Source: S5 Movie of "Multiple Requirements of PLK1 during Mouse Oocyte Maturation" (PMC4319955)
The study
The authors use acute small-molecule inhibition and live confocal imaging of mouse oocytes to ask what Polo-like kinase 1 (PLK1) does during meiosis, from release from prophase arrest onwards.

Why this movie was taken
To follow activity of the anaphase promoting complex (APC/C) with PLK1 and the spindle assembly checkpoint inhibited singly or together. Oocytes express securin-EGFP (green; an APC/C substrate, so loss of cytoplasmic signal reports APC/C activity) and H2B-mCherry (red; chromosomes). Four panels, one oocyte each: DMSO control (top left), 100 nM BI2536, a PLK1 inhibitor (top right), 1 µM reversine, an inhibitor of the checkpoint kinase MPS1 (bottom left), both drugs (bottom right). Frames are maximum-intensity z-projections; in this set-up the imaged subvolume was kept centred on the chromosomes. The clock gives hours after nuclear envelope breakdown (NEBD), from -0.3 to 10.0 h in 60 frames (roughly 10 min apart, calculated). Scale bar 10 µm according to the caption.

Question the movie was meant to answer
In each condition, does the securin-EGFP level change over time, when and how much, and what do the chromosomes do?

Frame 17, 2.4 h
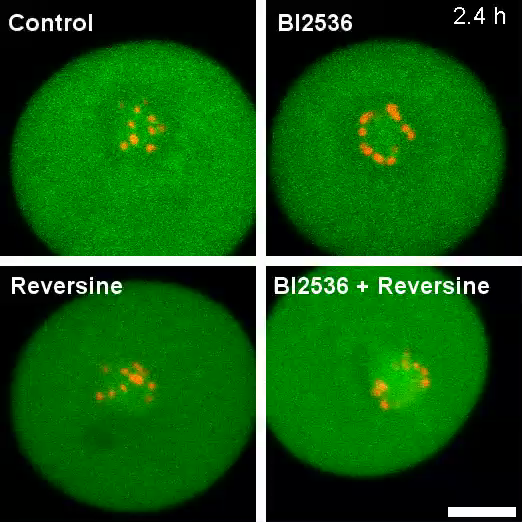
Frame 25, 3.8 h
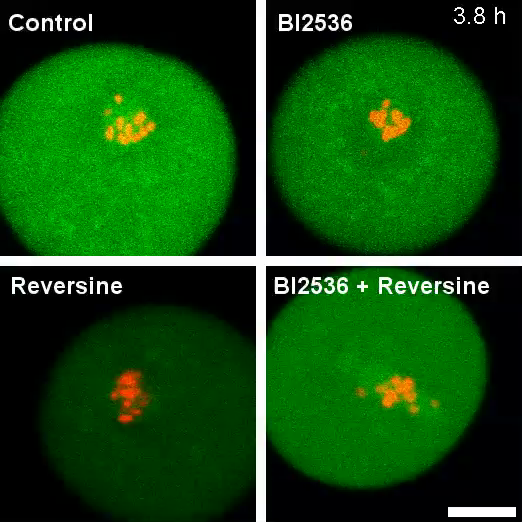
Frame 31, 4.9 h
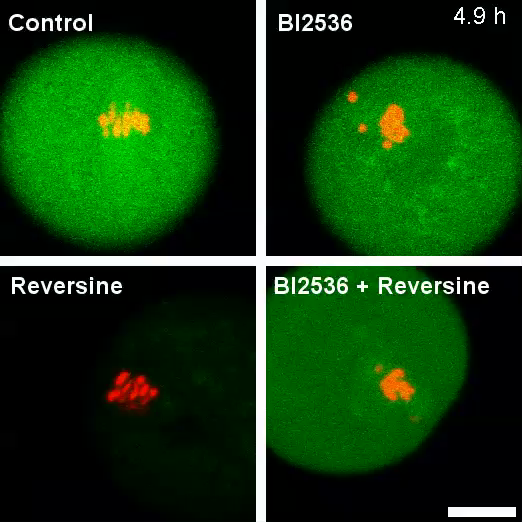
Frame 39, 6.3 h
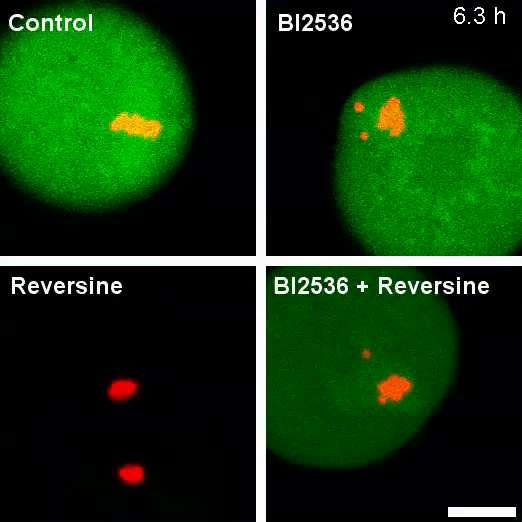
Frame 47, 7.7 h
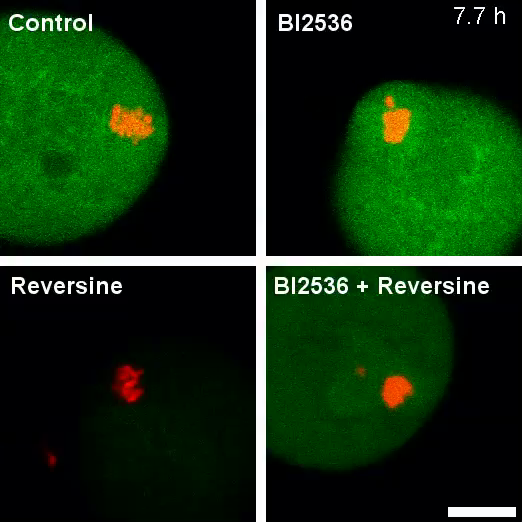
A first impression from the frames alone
Partial securin loss settles on a plateau instead of completing or reversing. Seen and estimated in the notes: securin-EGFP with both drugs declines slowly to a little over two-fifths of its early level by about 7.5 h, then holds to 10.0 h. Securin with BI2536 alone stays high and looks brighter after about 8 h than at about 2 h. Established: level reflects synthesis minus destruction. Inference: if synthesis continues with both drugs, the plateau means sustained weak APC/C activity in balance with synthesis. Alternatively the APC/C switched off and synthesis became negligible. A graded intermediate state differs from the rapid loss in control and reversine oocytes, and suggests PLK1 sharpens APC/C activation, perhaps by feedback.

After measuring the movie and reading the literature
Securin loss stalls halfway when two kinases blocked
In one filmed mouse egg with both PLK1 and the spindle checkpoint blocked, the anaphase-blocking protein securin falls slowly to a bit under half and then stops falling about 7 hours after nuclear breakdown, a half-finished loss that the authors already plotted for 15 eggs and reported.

Securin must be destroyed by the APC/C before an oocyte can separate its chromosomes. The first reader saw that with PLK1 and the checkpoint kinase MPS1 both inhibited, securin falls only part of the way and then stays put.

The plateau is seen in the 1 double-drug oocyte of the movie. Green is 131 grey levels early, falls about 18 per hour and sits at 57 (43%) after 7.8 h. The percentage depends on display scaling. The measurement finds the visible cases too: reversine alone loses over 90% and partly recovers; the control falls to about 26. The claimed late brightening with BI2536 alone is not supported (116 early, 118 late). No true bleaching control exists, but BI2536 alone stays high.

The source paper already reports this. Fig 5B plots the mean of 15 oocytes levelling at about half, and the text says approximately 50% remained and none entered anaphase. The authors' conclusion, that PLK1 is needed for full APC/C activity apart from the checkpoint, covers the main part of the reader's reading. The feedback idea was not tested.

What holds the level is not discussed there, and the tests that would decide it (cycloheximide, a stable reporter) are absent. The reader favoured weak activity balanced by synthesis. In this oocyte that fits poorly: the fall is nearly straight and breaks at 7.2 h, and models in which destruction drops fit better under every display distortion tried. The same fit finds the switch-off in the reversine oocyte at 6.2 h, and an eye-reading of the Fig 5B mean also favours a drop, though at about 9 h.

Other measurements speak against a general switch-off. S6 Movie, with BI2536 added at metaphase, loses part of its securin, keeps drifting down and needs no switch. S7 falls to near the control level. A protected pool is not far behind in the fits. Lack of rebound is not decisive, since washout oocytes, controls included, do not rebound either (Fig 7D). I put a late drop in destruction at about 55%, for this oocyte only.

One untested reading: PLK1 also drives destruction of EMI2, another APC/C inhibitor (PMC11811201), so blocking PLK1 might let EMI2 close down a weak APC/C. I give this 12%.

Verdict: a real partial plateau, seen in one filmed oocyte and already averaged over 15 and stated by the authors. Low interest.

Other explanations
1. Constant weak APC/C balanced by constant synthesis (first reader's lead reading; about 20%). For: Fig 5B reversine and control re-accumulate securin, so those oocytes keep synthesising; S6 BI2536 fits as well this way. Against: gradual approach expected, near-linear fall then break seen.
2. Protected securin pool sets the floor (about 15%). For: close second in fits; PMC8280194 finds securin not bound to separase is destroyed first. Against: reversine alone removes over 90% of the same reporter; securin is in excess over separase in that paper.
3. Shut-off with negligible synthesis: a form of the best explanation. No group rebounds after MG132 washout, control included (Fig 7D), so no rebound does not prove ongoing turnover. The fit that allows synthesis returns only 0.01 of start per h here v 0.06 in the reversine oocyte.
4. Bleaching, focus or drift (about 5%). No non-degradable green control exists. Against: BI2536 alone stays within 116-130 after 2.7 h. H2B peak near 242 is not a good bleaching control because red is near saturation in that panel.
5. PLK1 feedback sharpening APC/C activation: untested here; simple partial activation explains slow, incomplete loss equally well.

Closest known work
Nearest: PMC4319955 (source, opened): the same result, n = 15, same main conclusion. What is left as new is only the question of what holds the plateau, and that is untested.
PMC11811201 (opened): PLK1 with CDK1/cyclin B3 drives EMI2 destruction in meiosis I; BI2536 stabilises mouse EMI2 in frog egg extract; cites mouse oocytes lacking cyclin B3 arresting through untimely EMI2 (Bouftas 2022, not opened). Differs: no securin time course in PLK1-inhibited mouse oocytes in the passages read.
PMC8280194 (opened): timing of securin loss with reversine and cycloheximide in mouse oocytes; no PLK1 match in the text search.
PMC9295060 (opened): Ehmt2-null oocytes keep securin almost unchanged without sustained checkpoint; no partial plateau.
PMC5575893 (opened): pig oocyte PLK1 inhibition; no securin measurement in passages read.
PMC12436617 (opened; only references matched).
PMC6446836 (cyclin B3 in mouse oocytes): tried, not in the open collection; could hold a similar partial loss.

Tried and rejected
Late brightening of BI2536 alone: 116 early v 118 late, only a dip at 2.2 h differs. Simple exponential relaxation: worse than a ramp by 32 AIC units. Display gamma or offset creating the break: does not move it. H2B as a bleaching control: rejected, near saturation. No rebound as proof of turnover: rejected, Fig 7D groups do not rebound. S6 as a repeat of plateau with switch-off: rejected, it drifts down and fits without a switch. Switch-off fit on the control oocyte: finds 8.6-8.9 h but leaves autocorrelated residuals (0.50-0.55), so the models are only approximate.

